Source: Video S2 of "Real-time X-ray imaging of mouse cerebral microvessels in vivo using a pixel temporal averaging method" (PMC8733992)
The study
The authors develop pixel temporal averaging (PTA), in which each pixel's intensity is averaged over a sliding time window, and test it on X-ray angiography of the brain in living, anaesthetised mice, where breathing and heartbeat move the tissue.

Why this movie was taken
It shows one perfusion in a live adult male ICR mouse, processed with PTA; Video S1 is the counterpart processed by conventional temporal subtraction. Iodine contrast agent (180 µl, 133.3 µl per s) was injected into the internal carotid artery during synchrotron X-ray imaging at 33.2 keV. There is no fluorescent label: in this processed grey-scale view, brighter means more signal from contrast agent in the vessels. Single panel. The detector recorded 30 frames per s with 6.5 µm pixels (2048 by 788); the movie is a reduced version, apparently of the full field (about 13 by 5 mm). The averaging window and playback timing are not stated for this file; no clock or scale bar is visible.

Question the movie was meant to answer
Where and in what sequence does contrast agent appear in the vessels, and how steady are the vessels and background after this processing?

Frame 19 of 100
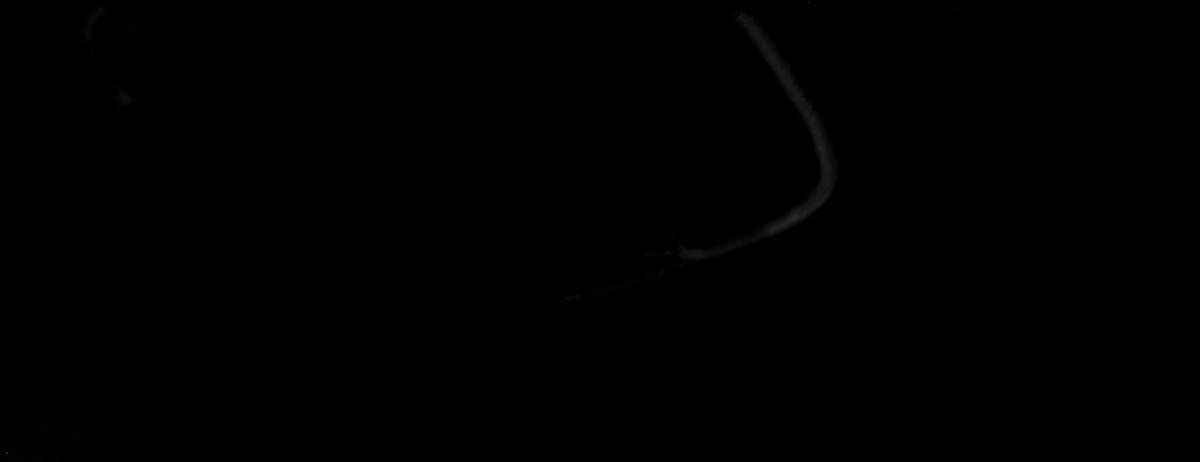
The mouse brain is fed by arteries that branch from the internal carotid, through the circle of Willis, into cerebral arteries, arterioles and capillaries, and drained by veins and sinuses. Iodine makes the blood space visible because it absorbs strongly just above its K-edge, near 33.2 keV, and an intact blood-brain barrier keeps such agents largely inside the vessels. The signal therefore tracks filling of the lumen, not the vessel wall or neurons. The 180 µl bolus takes about 1.35 s to inject, at a rate far above usual mouse carotid flow, so its spread reflects the pump as well as the heart. The experiment asks in what order the vessels fill, and how steady they stay despite heartbeat and breathing.

Contrast agent is just beginning to show. One smooth, curved trunk, roughly 0.15 mm across at this faint stage if the full field is shown, carries most of it; this is probably the internal carotid or its continuation into the middle cerebral artery, the territory imaged elsewhere with the same injection (PMC7467167). Beyond its bend, signal falls off into short side branches and a thin, broken line. The conventionally subtracted counterpart shows no vessel at this frame number, so either the averaging borrows from slightly later moments or the two files are offset; this dim image is the blurred edge of an arrival, not proof of dilute inflow. A faint arc and spot in a separate region could be another vessel, perhaps partly end-on, or residual tissue motion. No capillary blush or draining vein is visible.

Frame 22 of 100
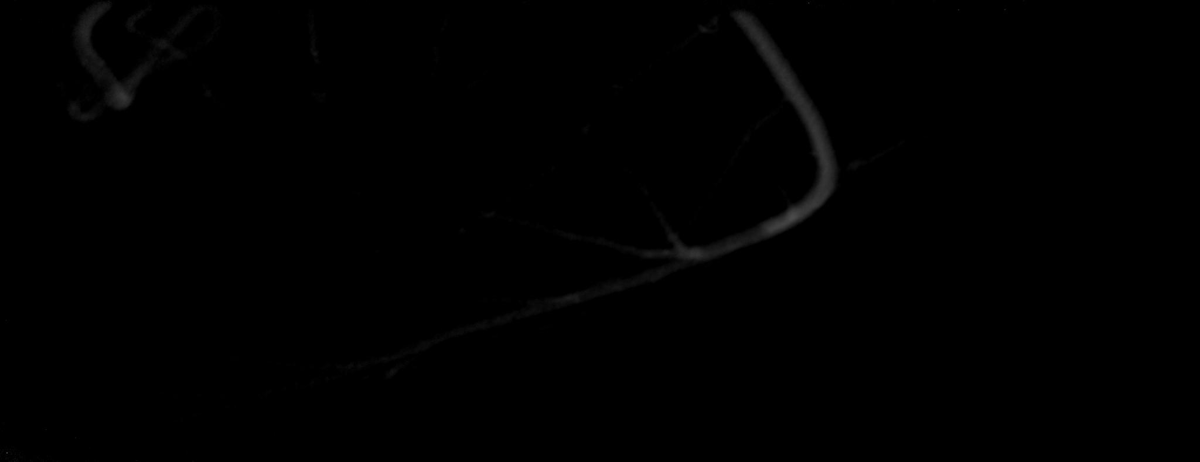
The arterial tree is now filling outward from the trunk. Iodine is replacing more of the blood in the trunk, which roughly doubles in signal along an unchanged course; it looks slightly wider only because its faint edges now clear the display threshold, so filling explains this better than dilation. Past the bend, the long main branch becomes continuous and extends distally, while finer side branches appear at the fork and along the trunk. Thin lumens hold less iodine along the beam, so their growth is partly signal crossing the visible threshold. The averaging also spreads arrival in time: at this frame number the conventionally subtracted counterpart shows a front only as far as the bend. The growth here therefore cannot be read as blood velocity.

The brightest trunk segment stays put, so it is probably vessel overlap or a stretch running along the beam, rather than a travelling bolus.

The separate arc and spot, uncertain before, now resolve into curving, looping vessels. Their early filling suggests another arterial route, perhaps connected outside the field. No capillary blush or draining vein is evident, and the vessels hold position against a quiet background.

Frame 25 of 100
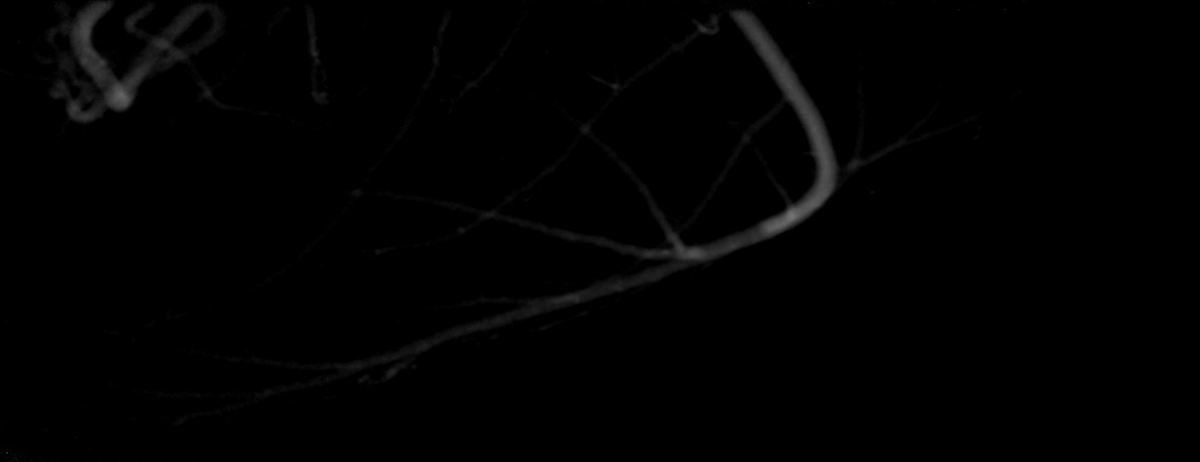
Contrast agent is now reaching the smaller arteries, so the tree shows several orders of branching. The long main branch has brightened to its distal end, where it divides into fine daughters, and thin side branches are continuous at the fork, along the trunk and beyond the outer side of its bend. Several of these were scattered dots before, and the dots have joined up along the same paths. That gradual joining does not mean the vessels filled slowly. In the conventionally subtracted counterpart a clear front runs through the trunk, the fork and most of the long branch within about four frames, and averaging over roughly 17 frames turns it into a slow rise.

Some fine vessels enter from the field's edge and cross the fork's branches, with bright points at the crossings. They probably lie at different depths and add their iodine in projection, though true anastomoses, common between pial arteries in mice, cannot be excluded.

The separate looping vessels fill into a tight coil and a thin side branch. In the counterpart they begin about four frames after the trunk, which supports a separate, perhaps longer or slower, supply route. Neither capillary blush nor an identifiable vein has appeared.

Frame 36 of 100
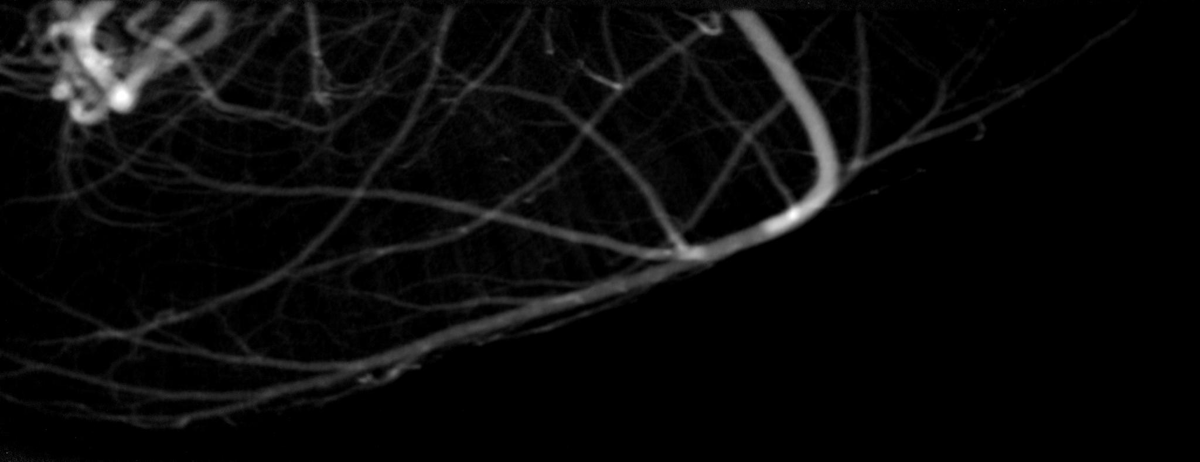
Iodine is now loading the finer arterial orders, turning a sparse tree into a dense, overlapping network. The sequence follows calibre: the larger branches strengthen first, then their thin daughters, and last a mesh of very fine vessels between them. The trunk, already well filled, gains proportionally less, so downstream concentration is catching up with the inflow.

The coiled vessels brighten strongly and many thin, curving branches appear around them. Some overlap the fanned-out end of a long branch from the fork, so the two supplies probably serve neighbouring or layered territories; projection cannot show whether they join. The coil's brightest points stay fixed, as expected for loops seen end-on or stacked.

The faint fine strands may be penetrating arterioles, though residual motion could contribute. Tissue beyond the long main branch stays nearly empty, suggesting this artery follows the brain's margin in projection. Large vessels hold their course. Their modest apparent broadening follows rising signal above the display floor and the averaged arrival rather than dilation, because the trunk keeps a nearly fixed width of about 0.23 mm in the counterpart once it has filled. There is no uniform capillary blush or identifiable venous drainage.

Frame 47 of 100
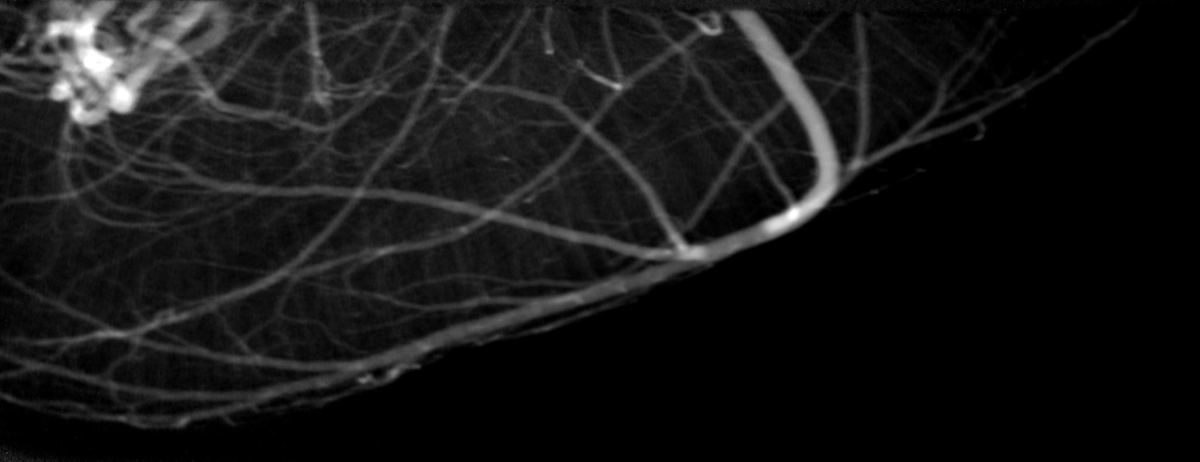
Contrast agent is now reaching the microcirculation. A diffuse haze builds gradually between the resolved arteries, the first sign of a capillary blush. Each capillary is narrower than a detector pixel, so thousands along the beam merge into a veil. The haze stops sharply at the margin followed by the long main branch and is weak in the pocket inside the trunk's bend. This favours blood volume in perfused tissue over a general rise in background, though unresolved arterioles and residual motion could add to it.

Meanwhile the trunk and its main branches gain little contrast over the tissue, suggesting that inflow concentration is near a plateau while iodine accumulates downstream. The coil ends brighter than it began, but its gain stops before the interval ends, with about a quarter of its bright area at the top of the display range, so that route has probably reached its peak. Fine strands running inward from the brain's margin are clearer within the haze, which supports penetrating arterioles. Vessel courses and widths hold steady. Some faint lines strengthen, but none can be identified as a draining vein.

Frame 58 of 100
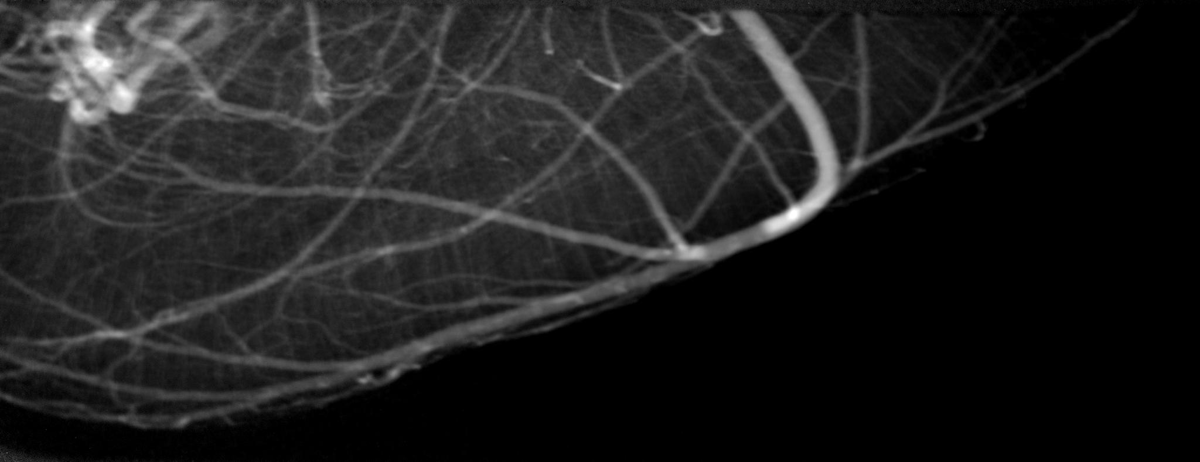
The capillary bed keeps loading while the arteries feeding it have stopped gaining. The haze between resolved vessels rises smoothly through the interval and now covers most of the tissue inside the brain's margin, so fine strands lose contrast against it although their paths persist. The trunk and its main branches hold nearly constant contrast over the tissue and constant width, as expected when iodine still enters at a plateau concentration and spreads into a microvascular volume that fills later. The pocket inside the trunk's bend stays darker, probably because less perfused tissue lies along the beam there.

The coil's brightest loops now fade, losing about an eighth of their signal almost everywhere. Because the trunk does not fade with them, a display change is unlikely; unopacified blood may be diluting this route first.

A faint glow also grows beyond the margin in one corner, perhaps extracranial tissue or residual motion, so not all haze need be cerebral capillaries. No draining vein is identifiable, and the larger vessels stay in register.

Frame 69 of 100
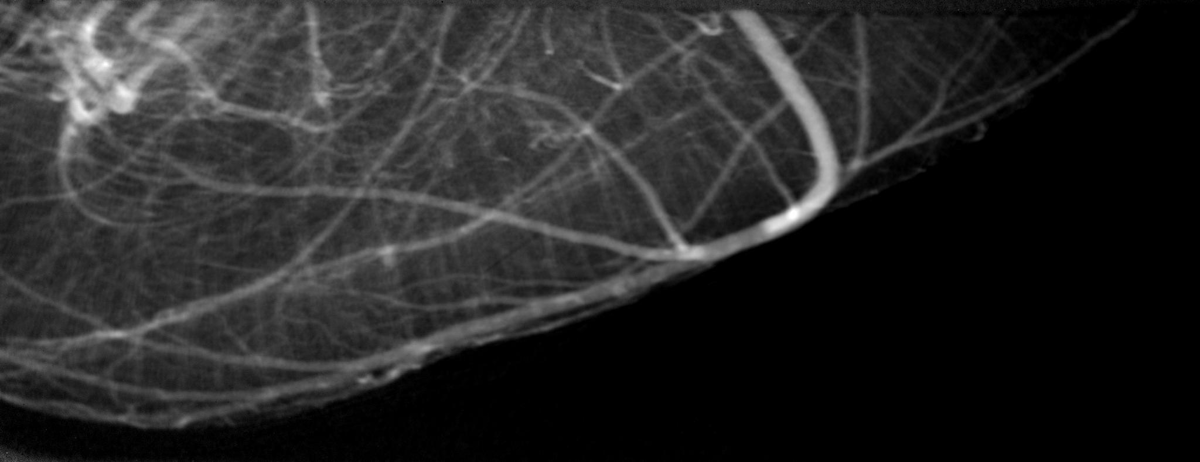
Iodine is probably now passing through the capillary bed into the first venules. The haze between the arteries keeps rising and becomes more textured, while new structures emerge gradually at fixed places: a small curled tuft beside a crossing of two branches, fine strands converging near that crossing, a short stub against another branch, a bright knot at the lower edge of the coil, and a faint, broad band lying obliquely between the trunk and the far end of the brain's margin. They were faint or absent when the arteries filled and brighten after the capillary blush, as expected for collecting venules and small veins. Their convergence fits drainage, but flow direction is not visible, and slowly filled arterioles or collaterals remain possible. No large vein or sinus is identifiable.

The trunk nearly holds its contrast and width, so inflow still appears near plateau and the arterial and later phases overlap. The coil's brightest loops fade further even as the knot beside them gains, supporting earlier washout along that route with late vessels filling over it. Large vessels stay in register, making tissue motion an unlikely cause of these steady, local gains.

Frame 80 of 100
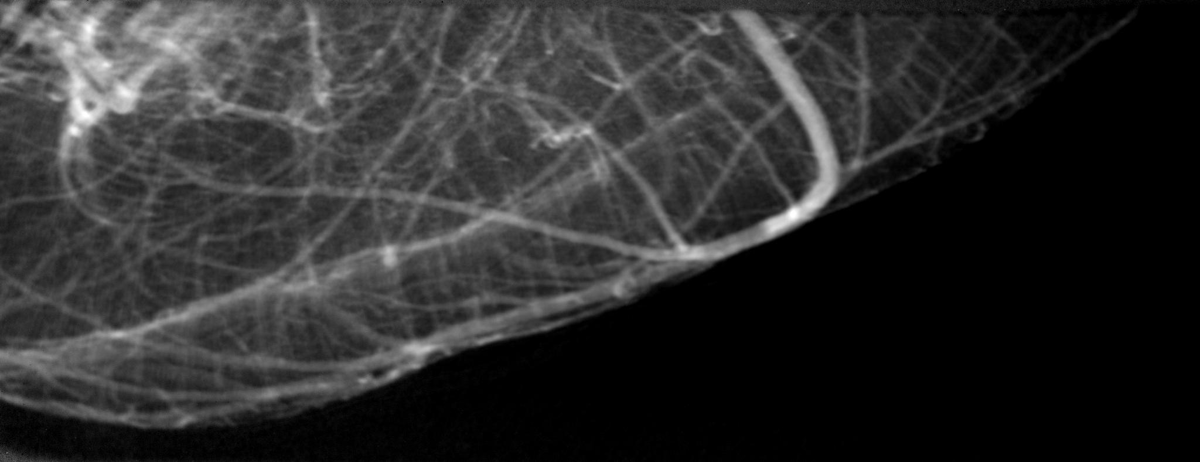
Contrast agent is now moving out of the arterial side into a later, probably venous network. The oblique band strengthens steadily into a broad, continuous path, while fine strands between it and the brain's margin sharpen and curve toward it, like small tributaries meeting a collecting vein. The curled tuft becomes a bright, winding vessel, and new thin branches emerge beyond the trunk and in the tissue below the coil. There, sparse branching paths replace the earlier field of short, fine strands, consistent with iodine leaving many small channels for fewer larger ones.

Several long arterial branches stand out less from the surrounding tissue. Their own signal does not fall, because the later haze and vessels overlie them, so a modest loss of arterial iodine is likely but partly hidden. The coil no longer fades overall: some of its first loops still dim, while the knot at its lower edge brightens strongly, probably a vein superimposed on them. The trunk stays bright, so inflow has not cleared. The gains occur at fixed paths beside stable arteries, so motion is an unlikely cause. Flow direction remains unseen, and late collateral filling could contribute; no major sinus can be identified.

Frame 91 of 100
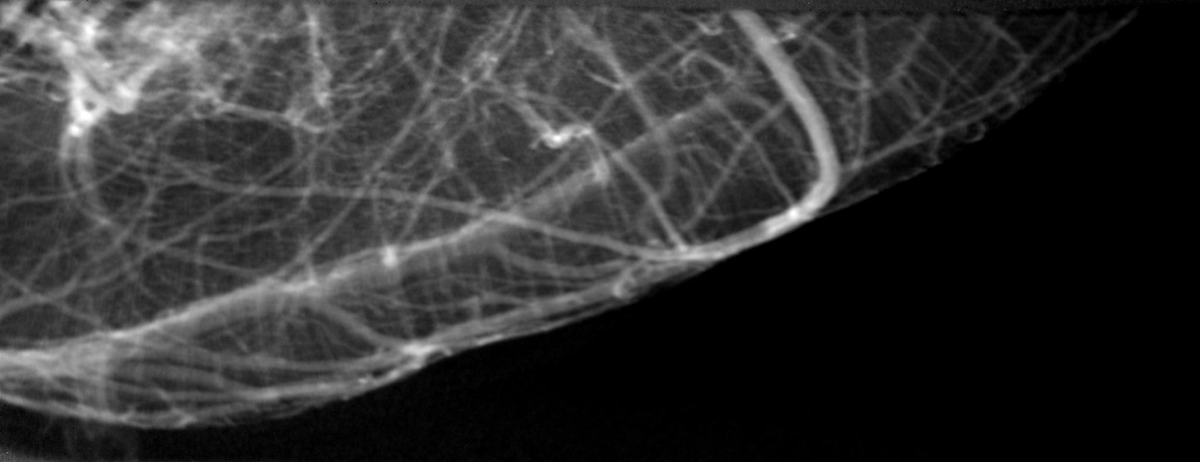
Contrast agent is now collecting in what is probably a large venous outflow channel, possibly a dural sinus. The oblique band brightens along its whole length into a broad, smooth path, and tributaries sharpen on both sides, including a curved vessel that emerges between the band and the trunk. The winding vessel that grew from the curled tuft keeps brightening and can be followed into the band, consistent with a tributary vein. At the end farthest from the trunk, the band widens into a wedge that fills late. From there a broad limb brightens progressively across the brain's margin, with faint strands just outside it. The band gains nearly together along its length, whereas the wedge and then the limb lag behind it. This order suggests drainage away from the trunk toward a confluence, though overlapping vessels filling at different times could look similar.

The trunk and its bright bend now dim slightly, and the long arterial branches lose a little more contrast against the tissue without clear narrowing, so the inflow plateau is probably ending as less concentrated blood arrives. The coil holds steady overall, with late-filling vessels adding signal where its first loops fade. Vessels stay in register, so motion does not explain these opposite changes.

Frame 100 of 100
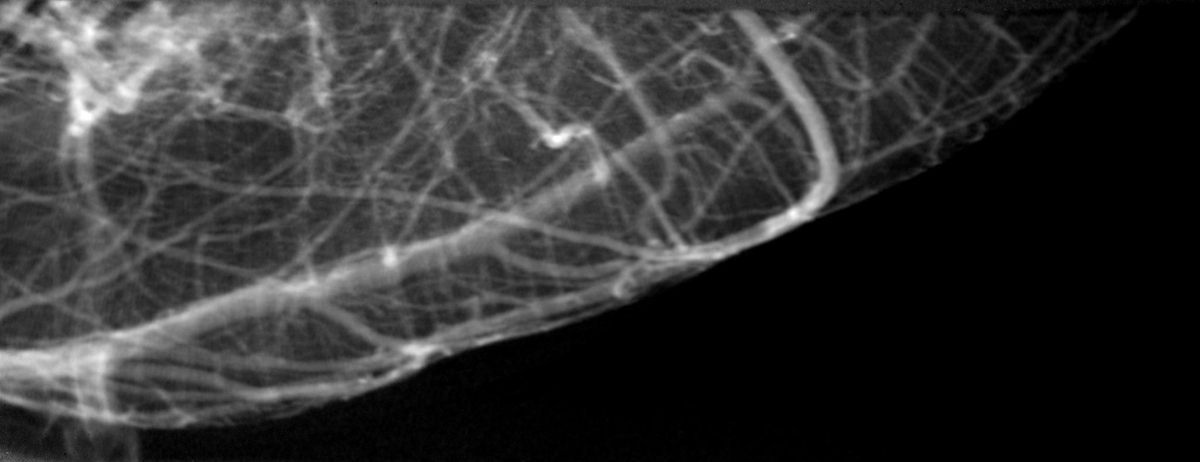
Iodine is now concentrating in the probable venous outflow while its arterial supply weakens. The broad band brightens further and more evenly, and the wedge at its far end, with the root of the limb leaving it, gains most. From that wedge, the limb crossing the brain's margin fills steadily into a wide, sharply edged channel, with fine branching strands beyond the margin. Another faint channel below the coil emerges and descends toward the same wedge. This late convergence fits a large venous junction. The band could be a sagittal-type sinus reaching a confluence, or a caudal rhinal vein, which in mice runs along the lateral hemisphere and joins the transverse sinus posteriorly (PMC4466257). Projection alone cannot choose between them or show flow direction.

Curved vessels between the band and the trunk also strengthen, probably as tributaries. The trunk fades slightly without clear narrowing, favouring dilution by less concentrated blood over constriction, while the long arterial branches hardly change under the overlying haze. The coil region stays bright and nearly constant, its early arterial loops now mixed with late-filling vessels.

Vessels stay in register against a quiet exterior. The movie ends before washout is complete, so it captures a broad artery-to-capillary-to-probable-vein sequence with overlapping phases, not a full transit.

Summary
Blood reaches the mouse brain through branching arteries, exchanges with tissue across capillaries and leaves through veins and sinuses. Iodine marks the blood space, so brightness reports how much contrast-filled lumen lies along the beam. At frame 19 iodine shows mainly in one trunk, probably the internal carotid or its continuation into the middle cerebral artery. By frame 25 it outlines several arterial orders and a separate coiled route, and by frame 36 a dense fine network. A diffuse haze, probably the capillary blush, is clear by frame 47 and strengthens by frame 58 while the trunk stays near plateau. Probable venules emerge around frame 69, and a collecting band by frame 80. From frames 91 to 100 this band and a limb crossing the brain's margin fill strongly as the trunk begins to fade.

If one movie frame equals one detector frame, frames 19 to 100 span about 2.7 s; playback timing is not stated, so this is conditional. Vein identities are inferred from late filling and shape.

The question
The movie answers the sequence in broad terms: trunk (frame 19), arterial branches and coil (frames 25 to 36), tissue haze (frames 47 to 58), then probable veins and outflow (frames 69 to 100). Averaging distorts the early timing. In Video S1 a sharp front enters the trunk at frames 21 to 22, passes the fork at about 23, reaches most of the long branch by 25 and the coil from 25. This movie behaves like Video S1 smoothed over roughly 17 frames, so vessels appear up to five frames earlier and fill gradually, unless the files are offset. Within the outflow, the band reaches half of its late gain at about frames 75 to 81, the wedge at 83 to 85 and the limb at 86 to 90, an order that suggests but does not prove drainage away from the trunk. Named veins and true transit times remain unresolved, and washout is incomplete.

Steadiness is clearly improved. In Video S1 the upper trunk shifts by about 50 µm in bouts recurring every 20 frames or so, probably breaths, and tissue edges leave flickering ghosts. From frames 32 to 75 here it stays within about 15 µm, and frame-to-frame change in tissue is about five times smaller at matched contrast. The black exterior is partly display clipping at zero, so its quietness overstates the gain.

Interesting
1. The coil peaks near frame 44 and loses about a fifth of its signal by frame 69, then levels off as late vessels fill over it, while the trunk declines only after about frame 75. Blood without iodine may enter the coil's route through the circle of Willis or another artery. In Video S1 the trunk also stays opacified for about 80 frames, or 2.6 s if frames are one-for-one, longer than the 1.35 s injection, so contrast may linger in the carotid. Confidence is moderate for the timing and low for both causes. Regional time-intensity curves with a recorded pump signal, repeated with the contralateral carotid briefly occluded, would test this.

2. A tortuous vessel, faint by frame 58 and a clear tuft by frame 69, brightens through frame 100 and can be followed into the collecting band. It is probably a winding tributary vein, though a slow collateral crossing the band in projection is possible. Confidence is high that it fills late and moderate on its identity. Micro-CT after vascular casting, with artery and vein markers in cleared tissue, would show its connections.

3. By frame 100 the bright limb and fine strands extend beyond the brain's margin. Mice have large intra-to-extracranial venous exits that humans lack, such as the petrosquamous sinus fed by the transverse sinus (PMC4466257), so this may be such an outlet; overlapping scalp vessels or separate external carotid filling are also possible. Confidence is low. Stereo or rotational angiography would separate depths, and external carotid ligation would test the alternative supply.

